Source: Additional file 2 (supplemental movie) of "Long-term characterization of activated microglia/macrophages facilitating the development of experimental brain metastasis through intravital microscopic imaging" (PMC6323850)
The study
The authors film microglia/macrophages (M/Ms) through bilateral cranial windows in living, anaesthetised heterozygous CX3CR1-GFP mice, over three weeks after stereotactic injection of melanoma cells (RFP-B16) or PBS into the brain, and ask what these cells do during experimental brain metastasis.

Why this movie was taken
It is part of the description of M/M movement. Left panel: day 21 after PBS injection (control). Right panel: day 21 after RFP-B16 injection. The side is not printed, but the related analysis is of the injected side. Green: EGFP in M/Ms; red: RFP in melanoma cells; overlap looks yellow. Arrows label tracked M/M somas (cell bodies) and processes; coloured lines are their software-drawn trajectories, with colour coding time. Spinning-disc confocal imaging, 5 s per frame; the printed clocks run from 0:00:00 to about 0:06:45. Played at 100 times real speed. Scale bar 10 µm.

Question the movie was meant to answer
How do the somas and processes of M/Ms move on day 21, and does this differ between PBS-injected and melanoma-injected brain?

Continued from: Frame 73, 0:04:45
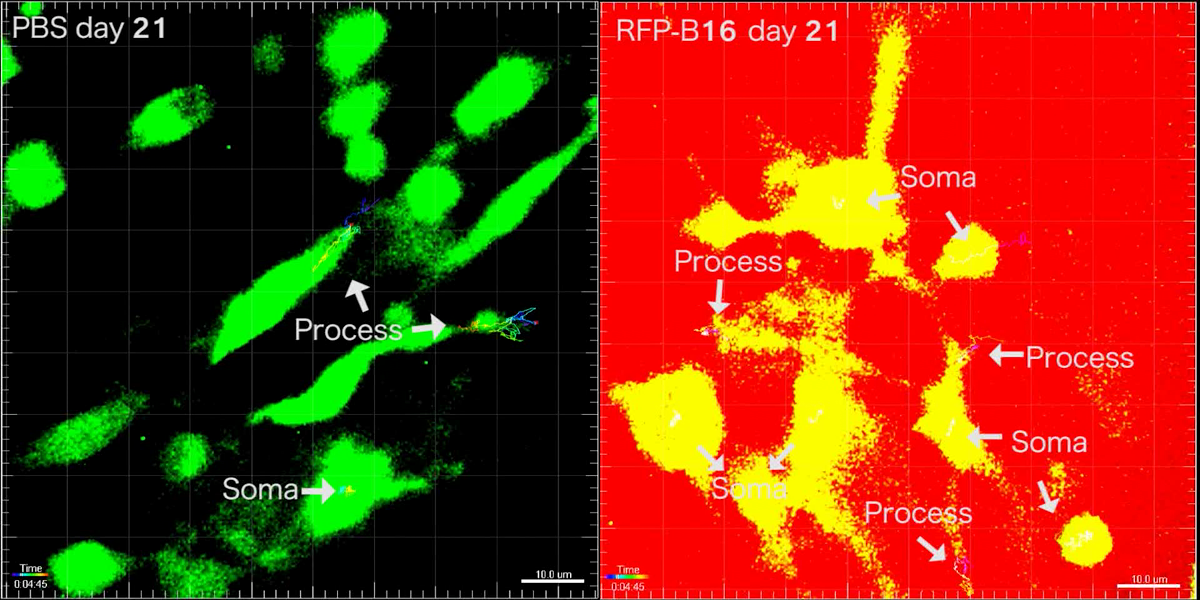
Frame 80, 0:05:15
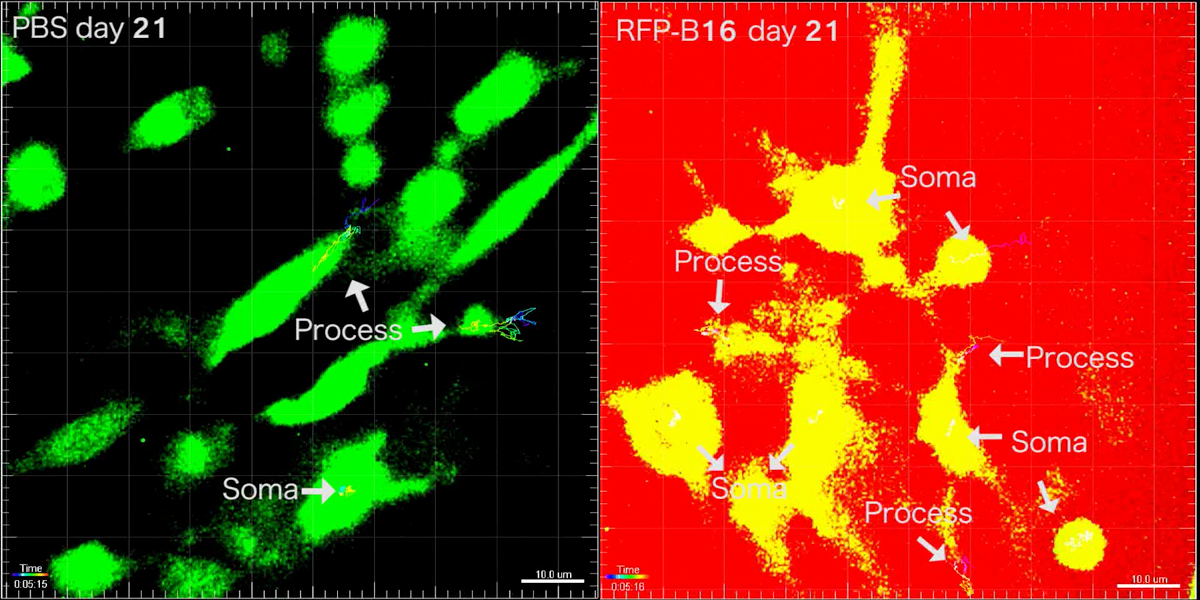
The crawling compact M/M in the melanoma brain now appears to reach the branched M/M. Its low corner lengthens as the branched cell's ragged arm thickens toward it, and by the end a narrow bridge joins them. This supports the earlier idea of a new protrusive phase, but the cell rounds up behind it and its body moves only about 1 µm. EGFP overlap cannot prove membrane contact. The branched M/M keeps its soma anchored while the swollen end of its left-hand arm sends out a fine, broken filament about 8 µm long, probably exploratory. The lower compact cell still shifts by about 1 µm at most.

In the PBS brain, the long neighbour regrows its strand mainly in the last 10–15 s, reaching the lower elongated cell's arm. Its return to the same place suggests repeated probing; lasting contact remains unproven. The rounded M/M beside the central cell fills a lobe downward into former haze. The lower elongated cell's knob persists as the arm behind it thins and its tail withdraws 1–2 µm. The labelled soma stays put.

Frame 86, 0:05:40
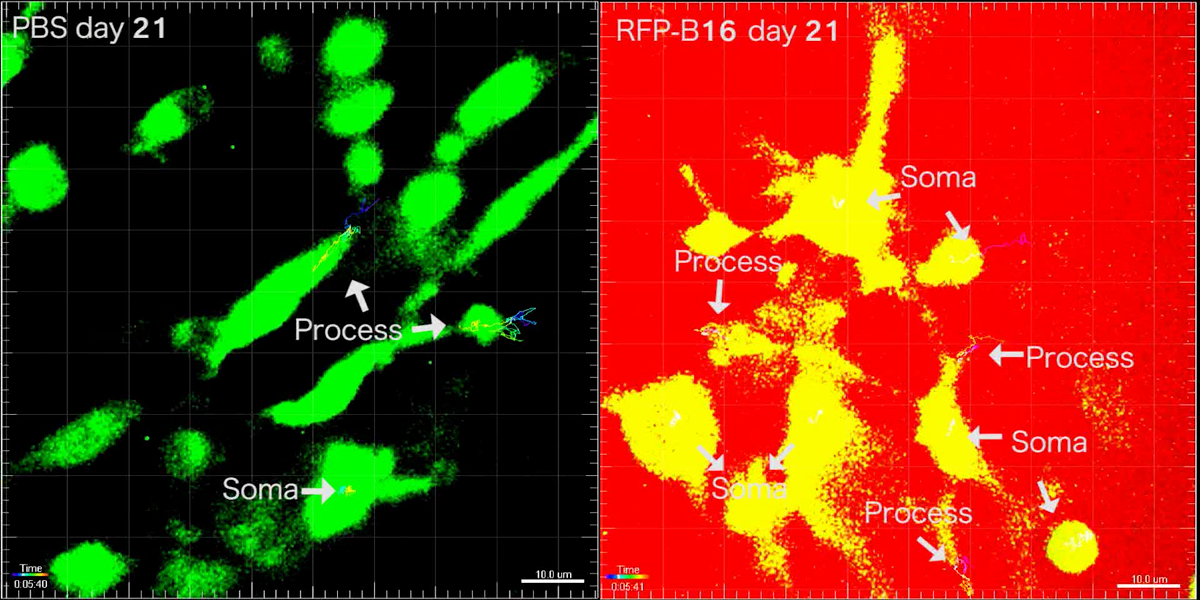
The crawling compact M/M and the branched M/M in the melanoma brain part again, but only just. Their EGFP bridge, visible for about 30 s in all, thins and breaks, leaving a gap of under 1 µm with haze still in it as the branched cell's arm turns blunt. A gap that small is close to what this imaging can resolve, so the cells may still touch or share a thin link; a brief, loose meeting is the most that can be said. The compact cell keeps a pointed front and creeps about 1.5 µm. The branched M/M consolidates its fine filament from broken dots into a continuous, slightly club-tipped process, supporting true outgrowth, while its soma stays anchored. The lower compact cell now drifts steadily by about 1 µm, still far less than its motile counterpart.

In the PBS brain, the central cell gathers faint EGFP beside its lower end into a small lobe, so that end forks. The long neighbour's strand breaks into beads and leaves the lower cell's arm, so this probe also ends without lasting contact. The lower cell's distal knob swells as its arm thins and its body slims, suggesting continued forward flow of cytoplasm. The labelled soma holds position but squares off its upper lobe, bulging toward the side arm. Protrusion can thus reshape a cell body without moving it.

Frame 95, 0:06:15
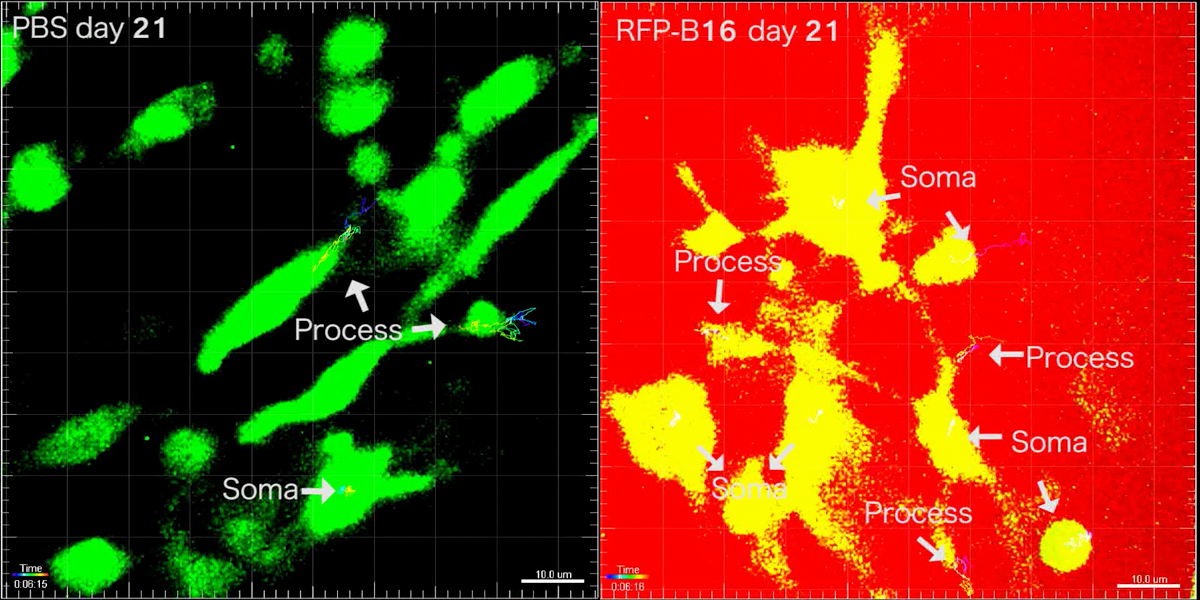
The lower elongated M/M in the PBS brain reverses polarity, regrowing its tail by about 5 µm. A faint tip appears first, then fills and tapers while the opposite knob persists. Protrusion probably leads and cytoplasm follows, so the earlier forward flow was only one phase of redistribution. The central cell merges its forked lower end into one blunt tip as its labelled process shortens by 2–3 µm. A bead beside the rounded neighbour gradually joins it as a pointed spur, probably a process entering the optical plane as well as growing. The long neighbour's beaded strand refills, showing that its break was temporary. The labelled soma stays put but buds upward.

In the melanoma brain, the upper compact M/M has nearly stopped. Its leading corner holds its place about 1 µm from the branched cell, while the shoulder above it fills and the rear draws in by about 1 µm, so this is mostly reshaping; its small body shift is no larger than the branched neighbour's own drift. The branched M/M loses its ragged spurs as its anchored body fills out, suggesting resorption. The lower compact cell drifts another 1 µm in the same direction, so it is probably slowly motile rather than fixed.

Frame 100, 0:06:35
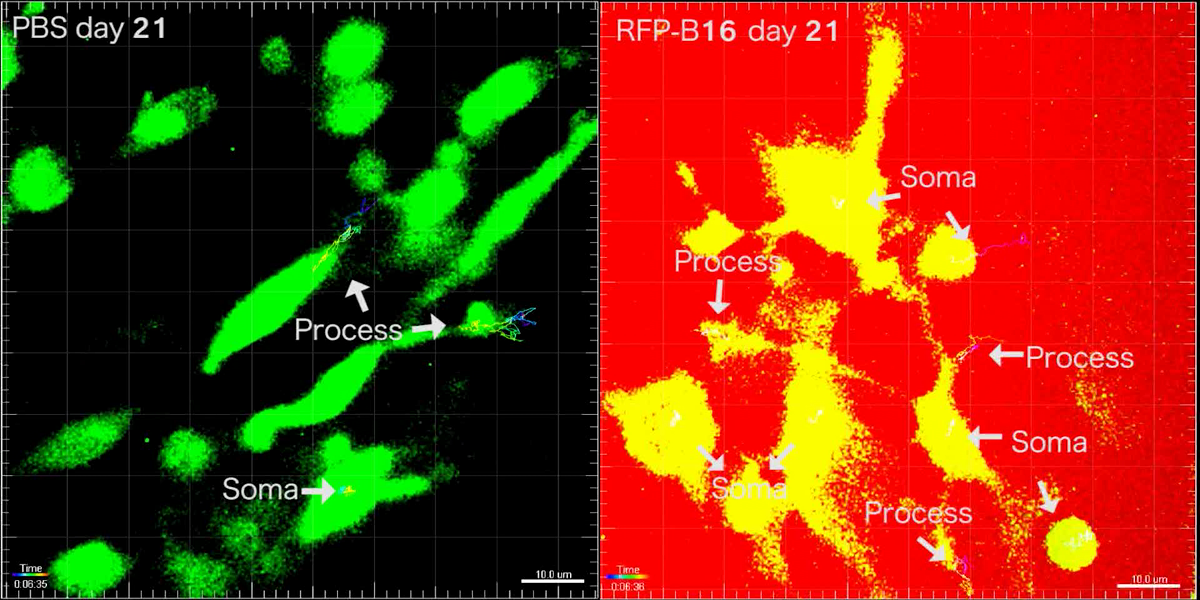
The lower elongated M/M in the PBS brain completes its change of polarity: its tapered tail fills into a blunt, rounded end while the distal knob shrinks slightly. This supports protrusion leading and cytoplasm following. The central cell does the opposite, tapering its blunt lower end, and the haze linking it to the long neighbour fades again. The rounded M/M's downward lobe also dims, perhaps through withdrawal or a focus change. The labelled soma keeps its position as its upward bud becomes more distinct.

In the melanoma brain, the upper compact M/M rounds up again, withdrawing its low corner with almost no net movement, so its last protrusion gains little further ground. The branched M/M's left-hand filament thins along its shaft, leaving a separate-looking tip, probably still joined by an undetected thread. Meanwhile the strand from its nearest arm to the labelled process below becomes more continuous, although membrane contact is unproven. The lower compact cell reverses, moving about 1 µm back the way it came, which fits local wandering better than directed migration.

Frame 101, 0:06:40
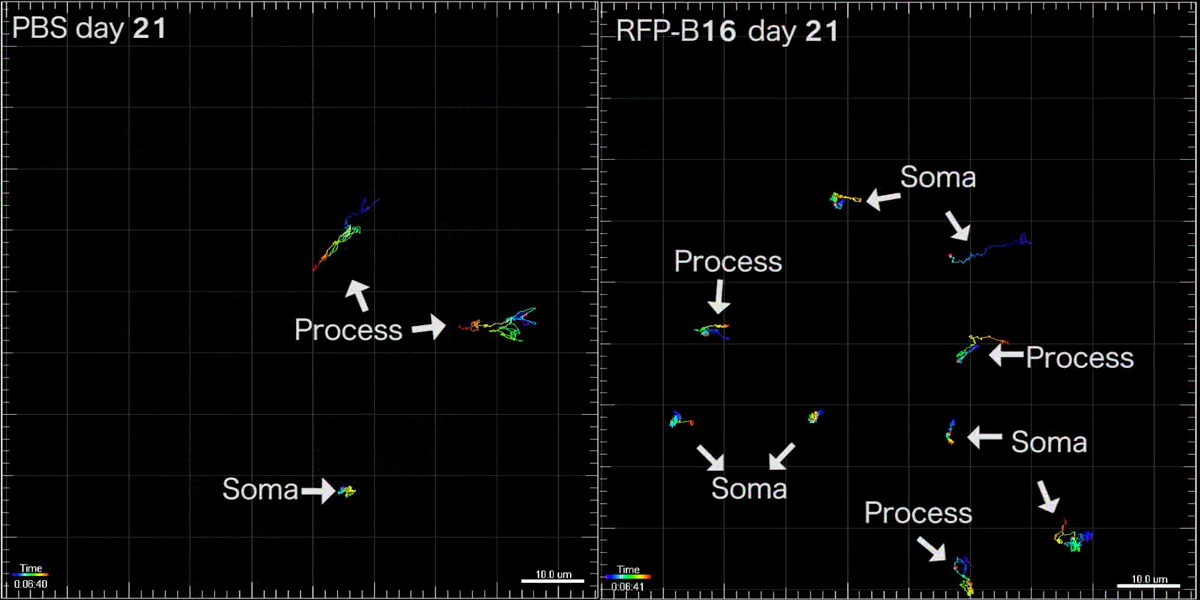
The M/Ms' positions now stand alone as tracks; EGFP and RFP vanish together because the image layer is switched off, so no cells are lost. The cursor on the time scale has covered only a third of its length, so the tracks span about 20 min, and only their early third matches the cells seen so far. In the PBS brain, the labelled soma wanders within about 3 µm over the full tracks, while the two labelled processes roam over about 13–15 µm and backtrack; in the early third the soma covers about 1 µm and the processes 5–7 µm. This fits an anchored soma with actively remodelling processes.

In the melanoma brain, the processes cover about 6–9 µm overall and 3–4 µm in the early third, and most somas stay within 3–6 µm. The upper compact M/M is the exception: it travels about 13 µm, nearly straight and entirely in early colours, averaging about 2 µm per minute, which supports persistent amoeboid crawling. The lower compact cell's looping track shows mostly local wandering. This hints at a motile subset near tumour and less roaming processes, but with one PBS soma tracked against six, the movie cannot establish a difference.

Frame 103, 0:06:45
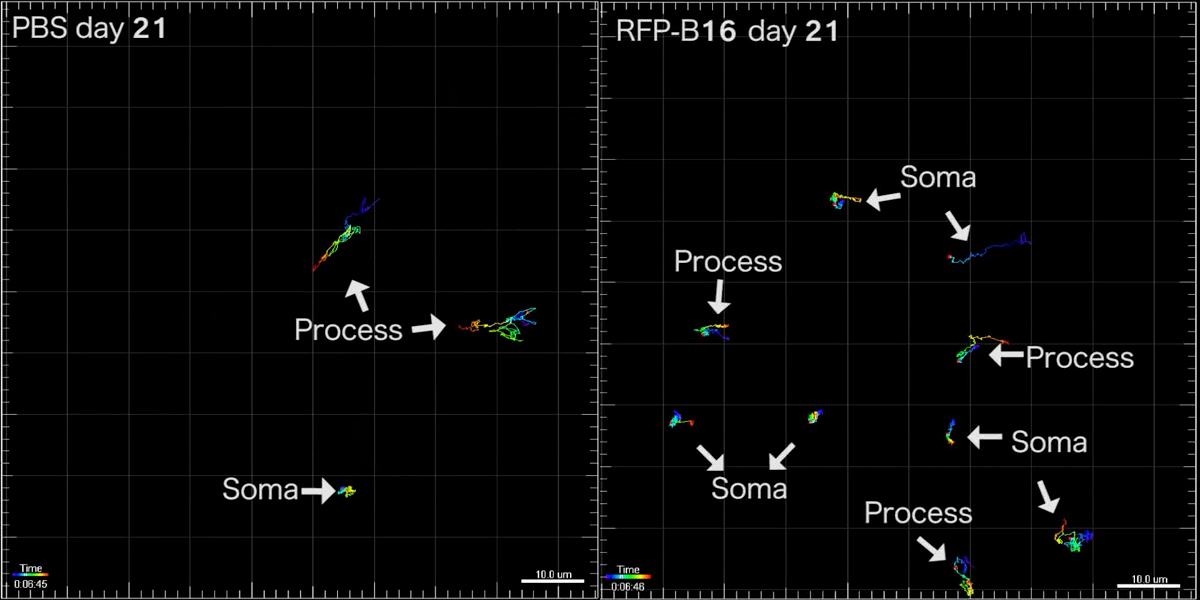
The M/Ms reveal no new movement in these last 5 s: every track keeps its shape while only the clock advances, and with the image layer still off, cell shape and contact cannot be checked.

The time coding does support one reading. On a scale of about 20 min, the upper compact M/M's track begins in the earliest colour and ends close to the colour of the present moment, with nothing later, so its roughly 13 µm path belongs almost wholly to the period in which the cell was seen. Its colours fit the crawl in the images, which continued beyond the first half before slowing near the branched M/M. Why its track stops here is unknown: it may have been lost from tracking or left the plane, as well as halted. The other melanoma-side tracks run on into much later colours, so their full extents include movement whose images are not shown.

Overall, most tracked somas stay local while processes remodel in both brains, with one clearly migrating soma beside melanoma. Whether tumour causes that motility needs more cells and animals.

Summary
Microglia/macrophages are phagocytes that sample tissue by extending and withdrawing processes, probably through actin assembly and myosin contraction. In the PBS brain, the labelled soma stayed in place while processes reversed repeatedly: the central cell's labelled process disappeared by 0:50 (partly, perhaps, because EGFP dimmed as recording began), regrew by 1:50 and shortened again later. The lower cell filled a knob along its labelled process (4:45–5:40), then regrew its tail (6:15). Strands between neighbours were transient.

In the melanoma brain, most tracked somas stayed local while their arms changed shape. One compact cell was the exception, moving about 13 µm toward a branched M/M. It protruded in front (1:50), pulled in its rear (2:20), glided (3:20) and joined the branched cell by an EGFP bridge for about 30 s (around 5:00–5:30); afterwards only a gap of about 1 µm separated them, so contact and separation are both unproven. It moved about 2 µm before 1:50, 6 µm by 3:40 and about 4 µm more by 5:40, so crawling was fastest mid-movie, then nearly stopped.

The cells are shown only until 0:06:35. The tracks and their colour scale cover about 20 min, and the clock runs on to 0:19:56 with the images off, so most track extents include movement that cannot be checked.

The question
Partly answered. The movie shows clearly how these cells move: somas mostly wander within a few µm while processes extend and retract (0:00:50–0:06:35). Whether melanoma changes this is not settled. Over the full tracks, labelled processes roamed about 13–15 µm in the PBS brain but 6–9 µm beside melanoma; over the imaged third, about 5–7 µm against 3–4 µm. The one clearly migrating soma was beside melanoma (1:50, 3:40, 5:40). That suggests less process movement and more soma movement in some cells, but only one PBS soma and two processes are tracked, against six somas and three processes. Cells were chosen by the authors, only one field represents each condition, and PBS cells are themselves not finely branched.

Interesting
1. Two compact cells beside melanoma differ: one crawls, the other mainly wanders, even reversing (6:15–6:35). They may be different cell types or states, or follow different local cues. The difference is clear, its cause unknown. Test by adding CCR2 and P2RY12 or Tmem119 labels and tracking many compact cells against tumour distance.

2. The upper PBS cell changes from one body with a faint tail into a chain of three rounded lobes (0:00, 3:40, 5:40). Its body first pushed down into a thin process whose tip stayed still (1:20–1:50). This could be cytoplasmic flow with local cortical contraction, squeezing through narrow spaces, or separate cells overlapping in depth. Moderately sure of the shape change, unsure it is one cell. Test with z-stacks, sparse membrane labelling, a vessel dye and myosin inhibition.

3. M/M arms and haze curve around a roughly 15 µm rounded EGFP-poor area beneath the branched cell (1:50, 3:40). They may surround a melanoma cell or vessel, but saturation makes this a guess. Test with unsaturated RFP, a vessel dye and three-dimensional imaging.

